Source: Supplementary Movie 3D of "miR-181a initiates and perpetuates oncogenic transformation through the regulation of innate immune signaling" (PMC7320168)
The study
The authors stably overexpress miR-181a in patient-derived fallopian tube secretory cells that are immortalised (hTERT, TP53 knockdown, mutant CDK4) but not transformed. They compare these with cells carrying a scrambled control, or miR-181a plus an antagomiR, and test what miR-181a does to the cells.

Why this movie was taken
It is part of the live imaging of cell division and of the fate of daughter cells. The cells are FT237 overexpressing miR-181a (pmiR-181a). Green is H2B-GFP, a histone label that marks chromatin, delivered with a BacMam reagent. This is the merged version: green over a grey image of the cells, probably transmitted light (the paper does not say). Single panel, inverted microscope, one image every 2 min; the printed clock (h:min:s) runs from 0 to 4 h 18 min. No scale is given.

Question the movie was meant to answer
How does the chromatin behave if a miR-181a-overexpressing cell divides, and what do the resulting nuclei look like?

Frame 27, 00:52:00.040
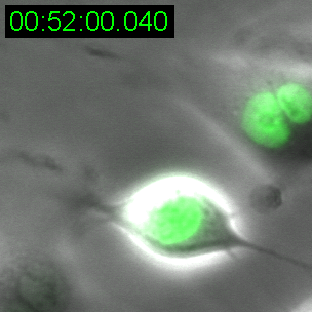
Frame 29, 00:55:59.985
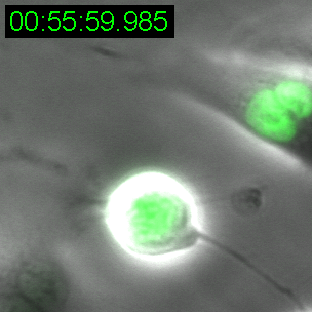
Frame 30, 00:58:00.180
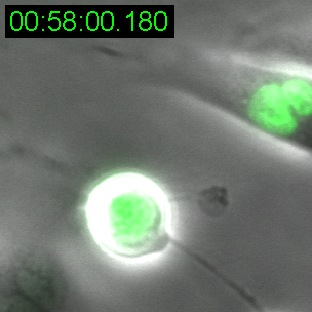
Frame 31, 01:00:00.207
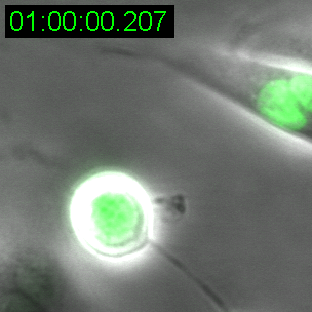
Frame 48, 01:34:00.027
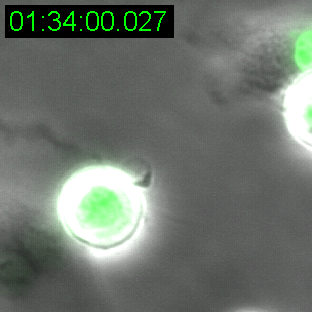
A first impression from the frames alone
Two lobes in the mother, two large lobes in each daughter: the two parental chromosome groups may have stayed partly unmixed through mitosis. The mother starts with two chromatin lobes, probably two nuclei. After envelope breakdown a notch between the groups lasts until about 44-52 min (note 2, Movie 3C). Each daughter then forms two dominant lobes joined by thinner chromatin, plus smaller knobs. Random wrapping of lagging chromosomes would explain scattered small lobes, but it does not specifically predict two large ones in both daughters. One idea is that the chromosomes from each nucleus kept their own territory on a shared or doubled spindle, as maternal and paternal chromosomes do in early mammalian embryos. Clustering of four centrosomes into two broad, forked poles would give a similar split and is the main alternative. The two-lobe pattern is seen; its origin is inference.

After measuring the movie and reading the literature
Lobed mother, lobed daughters: genome memory not shown
A fallopian tube cell with a two-lobed nucleus divides into two daughters that each end with two large, unequal lobes, but this happened in only one of three filmed divisions of two-lobed mothers, and nothing in the movies can show whether the two halves of the mother's chromosomes stayed apart.

The idea is that a mother with two chromatin lobes hands two separate chromosome groups to each daughter. The direct test, labelling one group, is not available in these movies, nor are spindle, centrosome or envelope labels. The cause is therefore untested, and the claim below covers one division.

What is seen: the mother has two overlapping lobes with nucleoli in both, and opposed notches remain until about 54 min. After a mostly compact phase it divides in two at 2:06 with lagging chromatin. Both daughters end with two large masses plus small knobs, split 61:39 in one and about 63:27:10 in the other. The lower daughter first looks like about four knobs around a dim centre, and a closed hole is measured in it later.

What speaks against parental memory: of three divisions of two-lobed mothers that I could follow, only this one gives two two-lobed daughters. In 3A a two-lobed mother gives two compact daughters, and in 3G the cell divides three ways. 3C is the same recording and is no repeat. The control in 1A has a round mother and a different label, so it does not test the link.

What speaks against my reading: shallow opposed notches return in frames 51-61, roughly along the division axis. The upper daughter was split about 50:50 when its lobes first appeared, while partly clipped. Watershed did not count four knobs. The ring in 3E is by eye; its core measure did not fall. A ring-like stage appears in only two of five divisions. The 3A mother may be one bent nucleus, and a second 3A daughter that looks two-lobed is not separated by watershed. Metaphase is clipped throughout.

I favour ordinary lobulation after a long, faulty mitosis at about 65%. Clustered extra centrosomes (20%) and unmixed chromosome groups (10%) remain open; display effects take the rest.

The source paper reports multilobed parents, abnormal daughters and slow division, and Fig. 3f shows these daughters. Supplementary Fig. 4A was not available. The nearest opened outside paper describes nuclei with a central void as an instability marker. Zygote papers on separate parental genomes were seen as abstracts only. What is left as new is a closer description of one cell, not a mechanism.

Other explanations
(1) Parental chromosome groups partly unmixed (about 10%). For: opposed notches for about 14 min after breakdown; shallow opposed notches again in frames 51-61; both daughters end two-lobed; upper daughter near 50:50 at frames 89-93. Against: link absent in 2 of 3 two-lobed mothers; late lobes 61:39 and 63:27 (the mother's lobe split could not be measured because of clipping, so equality was not a firm prediction); knobbly start of the lower daughter. Untested directly.
(2) Extra centrosomes clustered into two broad or forked poles (about 20%). For: TP53 knockdown, possible binucleate mother, long mitosis, lagging chromatin, tripolar division in 3G. Against: anaphase masses look single at frames 65-71, though clipped. No centrosome label.
(3) Clipping, focus or overlap as the full explanation (about 5%). Hides structure to about frame 90; late lobes are unclipped and persistent.
Separate question: the mother may be one notched nucleus rather than two (about 35%); clipping and overlap prevent a decision. If so, rival 1 loses its premise.

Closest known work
Nearest opened: PMC7320168, the source: same division, multilobed parents and abnormal daughters reported; only the frame-by-frame description of this cell and the link count (1 of 3) are left as new, and neither is a new mechanism. PMC10822581 (opened): toroidal nuclei with a central void as an instability marker; similar shape, still images, its causes stated as mostly unknown. Not opened, abstracts only: PMC2719800 and PMC3208627 (pole coalescence; centrosome clustering in tetraploid cells); PMC8563290 (dual spindles in bovine zygotes; full text refused for lack of calls); PMC9528162 (parental genomes segregating to distinct blastomeres); PMC7084716 (in fused cells, chromosomes of separate nuclei merge and segregate randomly).

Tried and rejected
Watershed lobe counts: setting-dependent; only the late lower 61:39 split is stable. Recovering green from the merge: also clipped. Neighbouring lobed mother in 3D: divides at the frame edge, daughters not assignable, not counted. Bright lobed 3A cell: clipped, daughters unequal and one with satellites; not counted, though its start (already irregular) could add another case without matching two-lobed daughters. 3E core ratio: no fall at frames 74-82, later merged with a neighbour. First hole script failed and was rewritten. Notch output was cut off at frame 62.

